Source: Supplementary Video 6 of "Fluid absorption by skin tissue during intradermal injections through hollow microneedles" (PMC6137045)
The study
The authors inject water through a single hollow microneedle (700 µm high, 100 µm lumen) into excised, stretched pig abdominal skin and image the tissue in cross-section by optical coherence tomography (OCT).

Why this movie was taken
It maps image-to-image change during one injection (Inj2, the higher frame-rate setting: 73.9 OCT frames/s, 13.5 ms each). Input pressure is 100 kPa; the needle is inserted, then retracted by 0.3 mm. This is a computed map, not raw OCT: each pixel is the correlation between small windows of consecutive images, averaged over three maps. Bright means high correlation (stationary); dark means low correlation (deforming tissue or noise). The paper describes greyscale maps; these frames appear in false colour. Single panel: the needle enters from above; OCT light comes from below through a fixed, transparent PDMS backing, so signal weakens and noise grows upwards. Water itself gives no OCT signal. Scale bar 0.5 mm. Described as real time; no clock is printed.

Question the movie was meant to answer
Where is the tissue deforming or stationary during the injection, and how does this pattern change over time?

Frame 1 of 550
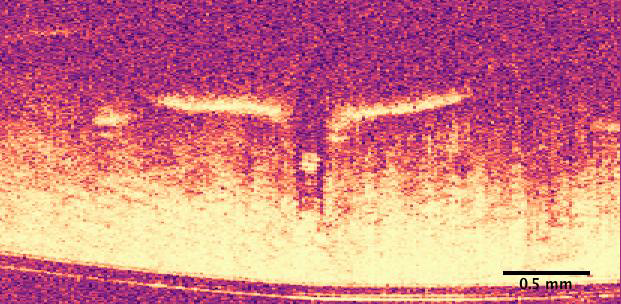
This is excised, stretched pig skin: a thin, keratin-rich epidermis facing the needle, over a dermis of interwoven collagen and elastic fibres in a hydrated, proteoglycan-rich matrix. In living skin that network bears load and holds interstitial fluid, which exchanges with blood capillaries and drains into lymphatics. Without circulation here, injected water can only enter by pressure-driven flow through the matrix, spreading fibres apart, swelling or tearing the tissue, or leaking back along the needle. Dermis resists flow, and needle insertion probably compacts it further, so the experiment asks where water pressure makes the matrix yield and how retraction changes that.

At this moment the deeper dermis is essentially at rest. High correlation runs almost unbroken through the tissue against the backing, including beneath the needle, so no expanding injection zone is evident. The narrow low-correlation column marks the needle track, probably largely needle shadow; the small stable spot within it is probably a reflection from the needle. The bright bands sloping toward it are probably a stationary skin surface, dimpled by insertion, or its contact with the needle base. Correlation falls gradually toward the surface, where fading signal cannot be separated from motion; the PDMS is likewise dark simply because it scatters little. Whether pressure is already applied cannot be told from this frame.

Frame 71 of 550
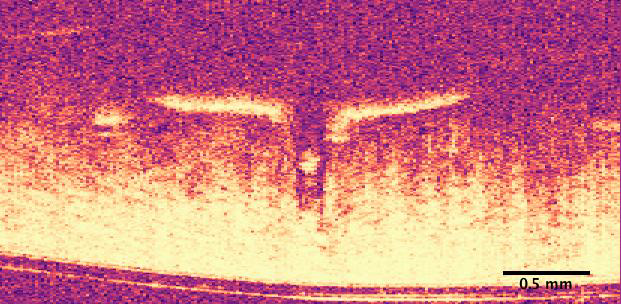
The dermis stays mechanically quiet through this interval. Correlation remains high in the deep tissue, including beneath the needle tip, and no low-correlation zone spreads from the track. The surface bands, needle track and tissue-backing boundary also hold their positions, so the skin has neither swollen nor recoiled measurably. Differences in the weak-signal superficial tissue are only flicker.

If water pressure is already acting, the matrix at the tip is withstanding it: collagen compacted by insertion, or tissue plugging the lumen, probably keeps flow too low to part the fibres. Equally, pressure may not yet have been applied. Slow seepage through the pores could escape detection, because water gives no signal and very gradual fibre movement barely alters consecutive images, but any seepage has not visibly expanded the tissue. The stillness gives a useful baseline against which later yielding or needle movement should stand out.

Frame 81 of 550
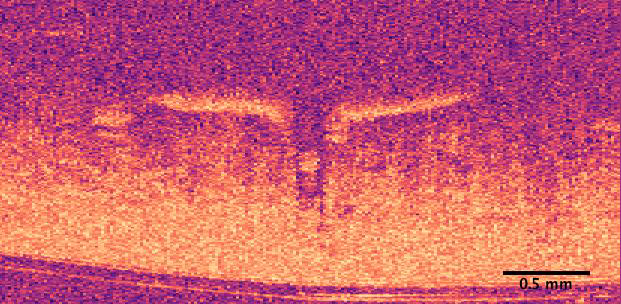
The whole imaged dermis loses correlation abruptly, having been still until one or two frames earlier. The drop is almost uniform from the tissue against the backing up to the surface bands, and far out to the sides, with no stronger focus at the needle tip. Water forcing collagen fibres apart should deform the tip region first and most, so this pattern argues against localized injection as the main cause. The needle track, surface bands and backing boundary stay in place in the averaged map, so no completed 0.3 mm retraction is visible yet.

The needle is probably just starting to withdraw. In structural OCT of the same injection, the needle and the skin pressed against its base begin to blur at this moment, so one of the three averaged image pairs would already span that movement. Releasing the load that dimpled the skin would shift its stretched fibres together through the full thickness. The nominally fixed backing reflection weakens in places too, so some vibration of the whole sample may accompany the start.

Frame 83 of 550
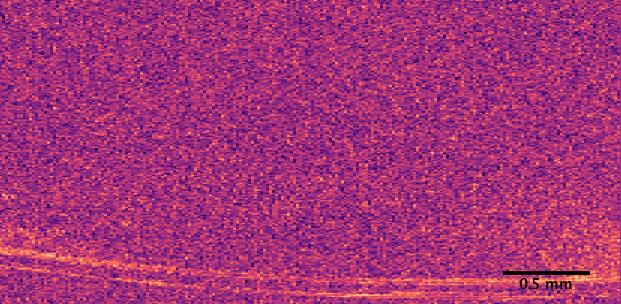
The skin is now moving as a whole through its thickness because the needle is being pulled back. Over two more frames the dermis falls to the noise floor, and the surface bands and needle track vanish with it. This stepwise loss fits a three-map average filling with successive mismatched pairs, so the motion spans at least three image pairs, about 40 ms.

The reflections along the fixed backing persist, though fainter, which makes an acquisition failure or whole-setup vibration less likely. Some correlation also survives beside the backing toward both margins, especially one, suggesting that the dermis moves less there than beneath the needle.

The map gives no direction, but structural OCT of the same injection does: the needle base has already lifted roughly 0.15 mm, while the skin surface lags behind and parts from it. Unloading the dimpled skin should let stretched collagen and elastic fibres recoil. Water could now be entering tissue freed around the tip, but this widespread motion hides any local expansion.

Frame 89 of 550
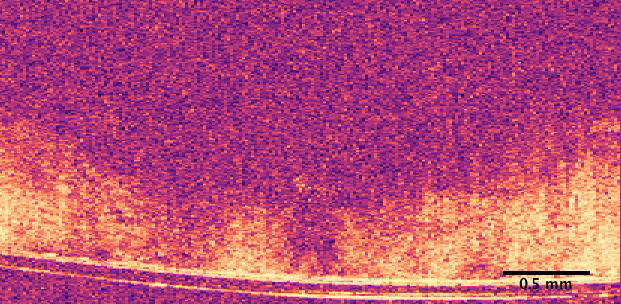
The dermis is settling from its margins and backing inward and toward the surface, while the tissue under the needle keeps moving. Correlation recovers first along the fixed backing and at both margins, then climbs and spreads inward over about 80 ms. That outlasts the three-map averaging, so the slowing is real. Dermis held by the backing and far from the needle would come to rest first, as expected if the needle is the source of strain.

A narrow low-correlation core remains beneath the needle, reaching almost to the backing between recovered dermis. In structural OCT of the same injection, the needle tip has already stopped at its new depth by now, so the remaining motion belongs to the tissue. A small pocket without signal has opened just below the tip, probably filled with injected water, and the detached skin surface is rising back toward the needle base. The core therefore probably combines an opening water pocket, confined to its upper part, with collagen re-expanding below it. Low correlation in the superficial dermis fits that rising skin, although fading signal there contributes.

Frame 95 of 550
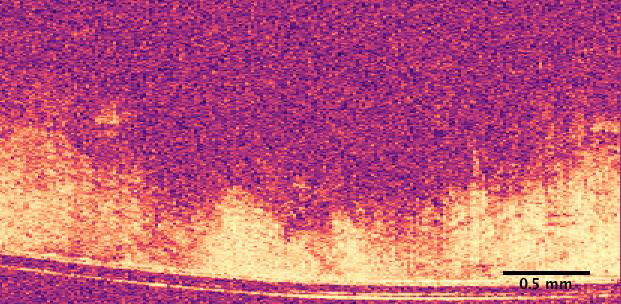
The deep dermis has almost come to rest, while the dermis above it, around the needle, keeps deforming. The low-correlation core beneath the needle fills from the backing toward the surface within about 80 ms, leaving a shallow notch. Structural OCT of the same injection shows that the signal-free pocket, probably water, does not reach down to the backing: it is a cavity roughly 0.1 mm across just under the tip. The deeper part of the core was therefore probably collagen and elastic fibres finishing their recoil.

The moving region is now a broad bowl, deepest near the needle axis and shallower toward both margins. Its lower edge sharpens but hardly rises. Much of this tissue correlated well before retraction, so depth-related signal loss alone cannot explain it. The needle is already still, so the tissue itself is expanding: the skin surface, left behind by the needle base, closes part of the gap, from about 0.17 to 0.13 mm on one side. Elastic recoil and water entering the loosened matrix probably both drive this; the maps cannot separate them.

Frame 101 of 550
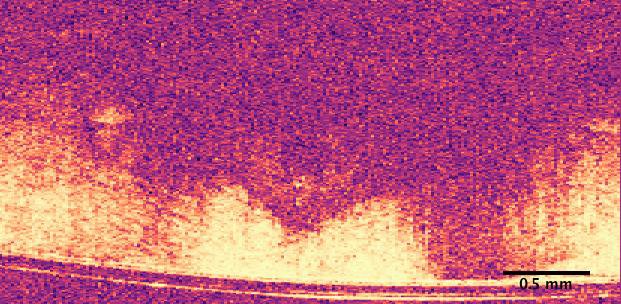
The deep dermis starts deforming again, now well to one side of the needle. Tissue roughly 1 mm from its axis, which had recovered, loses correlation through its depth almost to the backing. Over about 80 ms this zone spreads outward to nearly half a millimetre wide, longer than map averaging alone would explain. Meanwhile, dermis between it and the needle axis becomes more firmly stationary, and the opposite side changes little.

The motion is real compression: speckle in structural OCT of the same injection shifts several micrometres toward the backing and slightly outward in the part of this zone nearer the needle. Over the same interval a thin, weakly scattering cleft lengthens sideways from the tip on this side, in the dermis above the moving zone. Water has probably found an easier route between collagen layers and is pressing the dermis beneath against the fixed backing, although a cleft opened by recoil would look similar. Shadowing from above is excluded by the light direction, and the backing line persists. The bowl is no longer deepest near the needle.

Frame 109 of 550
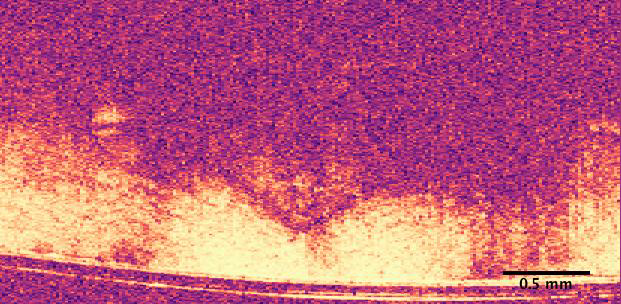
The deformation on one side of the needle is travelling outward. Dermis behind it is coming to rest, with a sharp recovered edge, while previously stationary tissue farther out loses correlation. The zone shifts by about 0.3 mm in roughly 110 ms and partly recovers its correlation, so strain there is weakening too.

The dermis it crosses stays displaced, by up to about 10 µm more toward the backing in structural OCT of the same injection, so vibration or column-by-column scanning cannot be the whole cause. The weakly scattering cleft above it also persists and lengthens. Elastic shear waves in soft tissue usually travel at metres per second, so a front this slow fits water advancing along the cleft and compressing dermis beneath as it goes; progressive fibre rearrangement or slip along the backing remains possible.

A small low-correlation patch persists by the backing on the opposite side, perhaps local slip or shear, and a faint streak appears below the central notch. Around the tip, dermis beneath the pocket is rising toward the needle by about 15 µm, so the central region is still expanding.

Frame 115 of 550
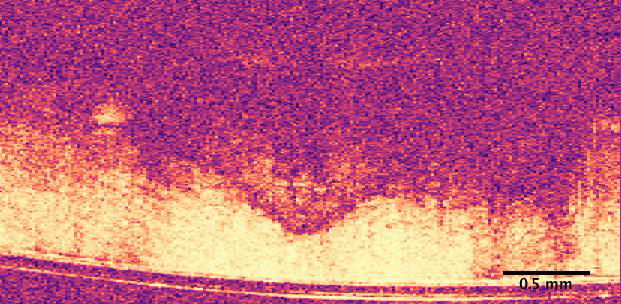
The deep dermis is settling, and motion is increasingly confined to the shallower tissue around the needle. Over about 80 ms, the off-axis zone shifts a further 0.1 mm or so outward while recovering strongly, leaving two weakened strips at its edges. The patch by the opposite backing and the streak below the central notch also fade. The weakly scattering cleft above the off-axis zone remains open in structural OCT of the same injection, so probably the dermis under it has been compressed and has come to rest, rather than the water having gone.

The bowl above hardly shrinks, while its lower boundary beneath the needle becomes smooth and rounded. This boundary separates dermis held against the backing from tissue that is rising toward the tip by about 10 µm over the interval, as expected if needle-compacted collagen is re-expanding, probably taking up water as it does.

Faint correlated bands also emerge high above the notch, where the needle base now lies. The needle stopped earlier; the bands appear as the skin surface comes up against the base again, showing that the skin has nearly regained the 0.3 mm given up by retraction.

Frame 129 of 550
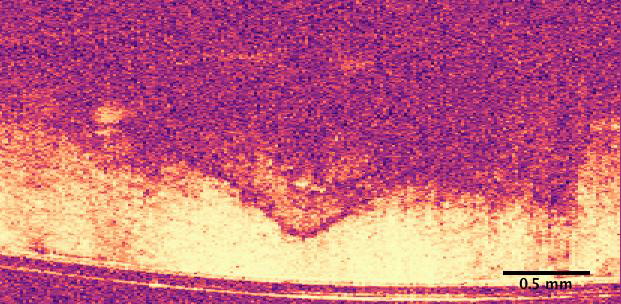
The deep dermis has almost stopped moving, and the tissue directly under the needle is now quieting too. Over about 190 ms the inner off-axis strip regains correlation, leaving mainly a weak strip near the margin, so compression of the dermis there has largely finished. The broad shallow region stays uncorrelated.

Inside the central notch, correlation fluctuates but then rises, around a small spot that becomes steady and marks the retracted needle tip. A thin low-correlation rim separates this material from the stationary dermis and runs up both flanks. The notch floor lies roughly 0.3 mm below the tip, close to where the tip was before retraction. Structural OCT of the same injection shows what fills that space: the signal-free pocket shrinks to a narrow arc as strongly scattering dermis swells up from below, rising about 25 µm toward the tip while tissue under the rim stays put.

The rim is therefore a layer of strain between expanding and stationary dermis. Needle-compacted collagen is probably springing back and drawing in water, displacing the open pocket rather than letting it grow.

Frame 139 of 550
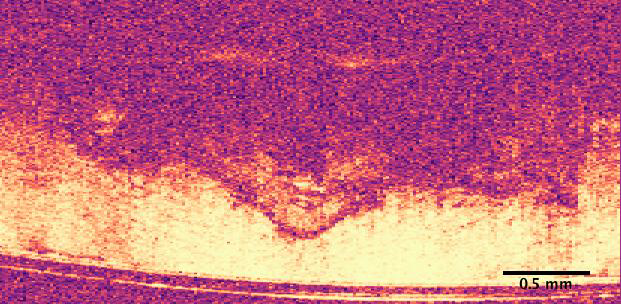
The dermis under the needle keeps expanding while the tissue around it quiets. Over about 135 ms, the reflections on either side of the needle axis strengthen overall. They lie roughly 0.7 mm above the spot in the notch, close to the needle's height, so they are its base and the spot its tip. The needle itself stopped long before, as structural OCT of the same injection shows; the strengthening means that the skin now pressed against the base is coming to rest.

Correlation also rises around the spot in curved layers, and the thin rim beneath persists without widening. It lies about 20 µm deeper than before, and dermis just above it has risen about 10 µm toward the tip. The rim shows no separate dark gap in structural OCT, so a water-filled space left by retraction is unlikely there; it is the zone where expanding collagen stretches away from dermis held by the backing.

Small patches recover above the dermis on the off-axis side, and the marginal strip fades further. The opposite margin dips slightly, near flicker level. Expansion is therefore real but slow, and confined to the tissue above the rim.

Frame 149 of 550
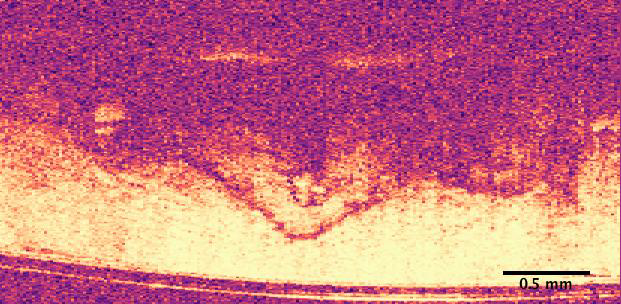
The tissue around the needle tip is slowing, and the remaining low-correlation zone narrows to a thin seam. Over about 135 ms, correlation rises beneath the tip and in the dermis flanking it, so the rim sharpens into a continuous V between two nearly stationary bodies.

Most of the space left by the retracted tip now holds steadily scattering dermis, which is still rising by about 10 µm over this interval while the dermis below the V stays put. Structural OCT of the same injection shows the V as the lower edge of this bright mass, without a dark gap along it. The seam is thus best read as a thin layer of stretching and shear at the edge of the expanding region, not a cleft. Tissue on both sides looks almost still because it moves less than a micrometre or two between images; only at the boundary does the pattern change fast enough to lose correlation.

The off-axis strip nearly disappears. Shallower tissue remains mostly uncorrelated, where slow movement and weak signal cannot be separated. Water is probably still entering the expanding collagen, but no longer fast enough to keep the whole region uncorrelated.

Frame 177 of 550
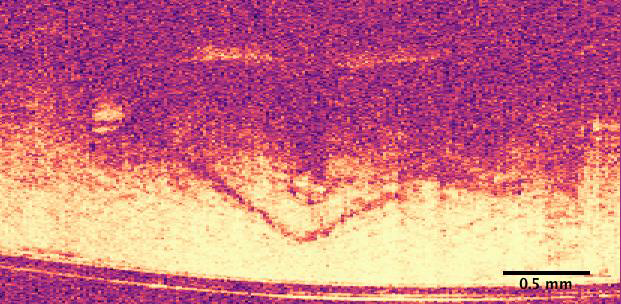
The injection site is still expanding, slowly: over about 380 ms the V-shaped seam beneath the tip creeps roughly 13 µm closer to the backing without widening. Structural OCT of the same injection shows dermis above the seam rising toward the tip by a similar amount, while dermis below it does not measurably move. The seam persists because strain continues there, and it moves deeper as more of the dermis that the needle had compacted joins the expanding region. A signal-free cleft is unlikely, because brightness simply steps down across the seam without a dark line.

A second, fainter low-correlation line becomes clearer just under the tip spot, roughly parallel to the seam. It matches the last remnant of the pocket that opened at retraction, now squeezed to a thin dark arc between the tip and the swelling collagen, so it probably still holds water. On the off-axis side, the shallow dip in the dermis fills slightly as correlation returns.

Water at 100 kPa therefore seems to be entering the matrix at a falling rate, spreading fibres gradually instead of inflating a cavity.

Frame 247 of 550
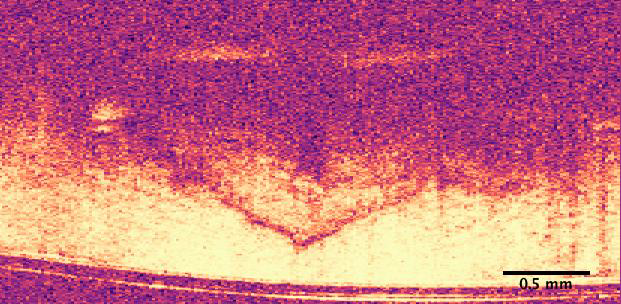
Over about 0.95 s the expanding region beneath the needle slowly takes in more of the deep dermis. The V-shaped seam creeps roughly 25 µm closer to the fixed backing at its point and somewhat farther along one flank, so the V flattens. Its outer arms become harder to follow. Structural OCT of the same injection shows the wedge between tip and seam rising about 25 µm toward the needle, while dermis below the seam hardly moves. At under a micrometre per image, such creep leaves the tissue on both sides looking almost stationary.

Water has probably spread the fibres of collagen compacted by the needle, so the wedge grows upward as its lower boundary recruits deeper dermis. Slow viscoelastic relaxation of the matrix could add to this. The line beneath the tip fades, as expected if the remaining pocket closes. In the last map or two the wedge, its flanks and the needle reflections all lose correlation together; a single mismatched image pair or brief jolt would do that, so it is not evidence of faster swelling. Strips near one margin also darken again.

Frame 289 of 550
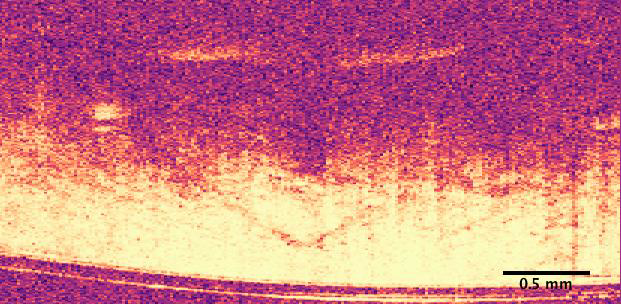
The tissue beneath the needle is quieting as its expansion slows. The wedge between tip and seam is uncorrelated for only three maps at the start, and again, together with the whole seam, for three or four maps about 0.25 s later. Each episode is about as long as one mismatched image pair lasts in a three-map average, and distant tissue and the needle reflections dip with it, so these are brief jolts or timing gaps and not bursts of swelling. Between them the wedge regains high correlation.

Over the full 0.57 s the seam becomes faint and broken, surviving mainly near its point, which creeps only about 10 µm closer to the backing. In structural OCT of the same injection, the wedge still rises about 12 µm toward the tip. Expansion therefore continues at roughly 20 µm per second, and the seam fades because fibres at the boundary now shift too little between images to lose correlation.

Flanking dermis also recovers somewhat closer to the surface, again pointing to slower straining, while the strips near one margin persist. Pressure, the growing resistance of stretched collagen and water uptake are probably approaching balance, without having reached it.

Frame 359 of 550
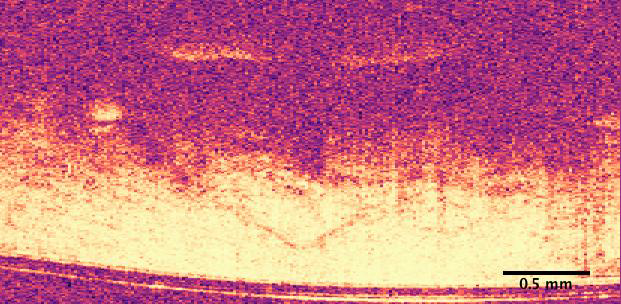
The region beneath the needle goes on expanding for another 0.95 s, but too slowly to disturb most of the dermis. The V-shaped seam becomes continuous again within about 0.16 s and persists along both flanks, though paler by the end. Its point creeps about 15 µm closer to the backing, and structural OCT of the same injection shows the wedge above rising by a similar amount, with dermis below still. The wedge keeps its high correlation because it moves nearly as one body. The seam remains the edge where that body stretches away from dermis held against the backing, and its contrast falls as the rate drops to about 14 µm per second.

The strips near one margin strengthen and then fade while the dermis between them and the seam stays still. They run straight along the light path, so scan instability is as likely as local slip. The slight overall graininess at the end is near flicker level.

Water is probably still seeping into the wedge through pores between collagen fibres. Leakage upward cannot be judged, because signal there is too weak.

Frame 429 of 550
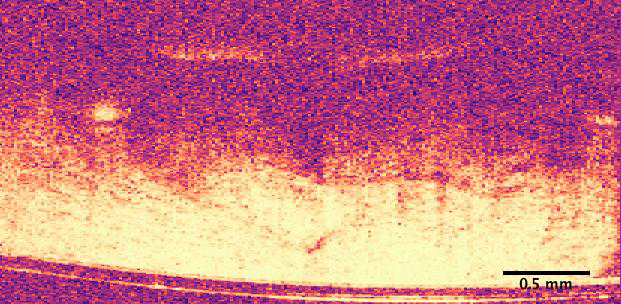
Deformation beneath the needle becomes visible only at one short segment near the point of the V-shaped seam. The seam first fades almost completely. Both flanks then flash back together for three maps about 0.6 s into the interval, the time that one mismatched image pair lasts in the three-map average, so this is probably a jolt or timing gap. Over the last 0.3 s a darker, slightly thicker segment about 0.15 mm long emerges just to one side of the point, while the flanks stay well correlated.

The wedge above is not quite still: structural OCT of the same injection shows it rising about 10 µm toward the tip over the 0.95 s, with dermis below unmoved. Expansion is thus continuing at about 10 µm per second, now too slow to disturb most of the boundary between one image and the next. The short segment is probably where strain stays most concentrated, at the sharpest bend of the boundary, although a small water-filled opening there would look the same. The point has not clearly moved deeper.

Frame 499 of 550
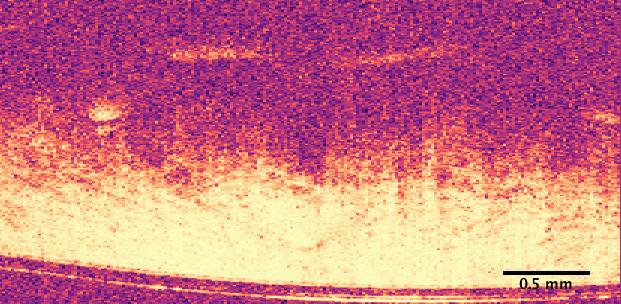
The last clear site of deformation beneath the needle weakens, while slow expansion continues almost unseen. Over about 0.3 s the short dark segment fades. A thin, shallow arc remains or returns faintly around the point for another 0.4 s or so, interrupted by one brief event: the whole V, including a long arm on the side opposite the segment, reappears for three maps and is gone. That is how long a single mismatched image pair stays in the three-map average, so probably one jolt or timing gap briefly exposed the boundary. Structural OCT of the same injection shows little extra displacement across it, at most a micrometre or so.

Over the 0.95 s the wedge still rises about 9 µm toward the tip, and the point lies about 8 µm closer to the backing, while dermis below stays at rest. The boundary between expanding and held dermis therefore persists even when the map hardly shows it.

Closer to the surface, the edge of the stationary dermis becomes slightly more ragged, but this barely exceeds flicker. Water is probably still being taken up slowly by the wedge; leakage upward cannot be seen.

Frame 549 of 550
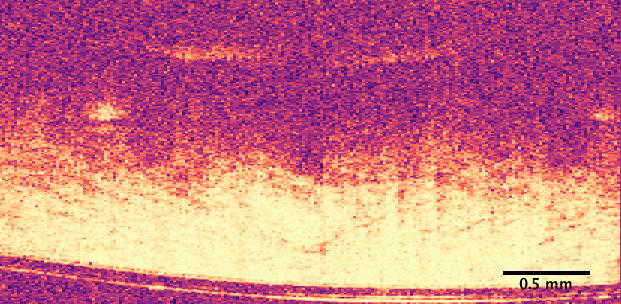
The region beneath the needle is still creeping upward, by about 5 µm over this 0.68 s, while the dermis below the V-shaped seam stays at rest. The whole seam loses correlation together about 0.2 s into the interval and recovers after three maps, about 40 ms. One arm then reaches more than 0.8 mm out to the shallower tissue. A fainter, similar flash of the seam follows about 0.25 s later. A small weak spot at the point persists to the end.

Three maps is the averaging window, so each flash needs only one mismatched image pair, and structural OCT of the same injection shows no step in the wedge beyond its steady creep. A sudden release between collagen layers is therefore not supported; a small jolt or a longer gap between two images would bring out the slowly moving boundary in the same way. The short tail below the point belongs to a narrow column running from the needle tip along the light path, so it probably reflects scanning or needle vibration and not parting fibres.

The movie ends with the seam's point about 10 µm closer to the backing than at the start of the interval: swelling is slow but not over.

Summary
Dermis is a water-filled network of collagen and elastic fibres. Needle insertion probably compacts it, so injected water must seep through its pores or part its fibres. The dermis is still until about 1.07 s, then moves through its whole depth (1.08–1.11 s) as the needle is pulled back 0.3 mm. Structural OCT of the same injection shows the tip at rest again within about 60 ms; all later motion is the tissue's own. The skin surface, left behind, rises to meet the needle base by about 1.5 s. A signal-free pocket, probably water, opens under the tip and a cleft spreads sideways, while dermis below that cleft is pressed toward the backing in a front travelling outward (about 1.3–1.6 s). Dermis beneath the tip then swells upward and closes the pocket by about 2 s. The V-shaped seam is the lower edge of this expanding region. It moves about 0.13 mm deeper between 1.5 and 7.4 s, ever more slowly.

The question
The movie answers this largely. Deep dermis is stationary at first (frames 1–71), deforms throughout (81–83), then settles from the backing and margins while tissue around the needle keeps expanding (89–115). Low correlation contracts to a V-shaped band (129–177) that advances and fades (247–549). Dermis above the band rises toward the tip, by about 25 µm per second near 3 s and under 10 by the end, while dermis below hardly moves. A faster-rate fade therefore means slowing, not arrest. Brief returns of the whole V mostly last three maps, the averaging window, and probably mark single mismatched image pairs. The maps alone show neither direction nor water, and superficial dermis cannot be judged because its signal is weak. Elastic rebound and water uptake remain inseparable without a zero-pressure control.

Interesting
First, the band forms close to the pre-retraction tip depth and moves deeper as tissue above it lifts. Compacted collagen probably re-expands and draws in water, recruiting deeper dermis; the other injection in this study shows a similar V whose flanks spread outward. Confidence is moderate to high that the region expands, moderate that water drives it. Compare retraction at zero pressure, recording flow.

Second, the open pocket shrinks while pressure is presumably on. Water probably passes from the cavity into swelling matrix. Confidence is moderate. Dye injection followed by histology, or a scattering tracer, could test this.

Third, off-axis dermis moves again after recovering, and the disturbance travels about 0.3 mm outward in 110 ms. It leaves the dermis lastingly displaced toward the backing beneath a lengthening weakly scattering cleft, so water running between collagen layers is the likeliest cause. Confidence is moderate. Repeat with pressure off, and with altered scan direction.

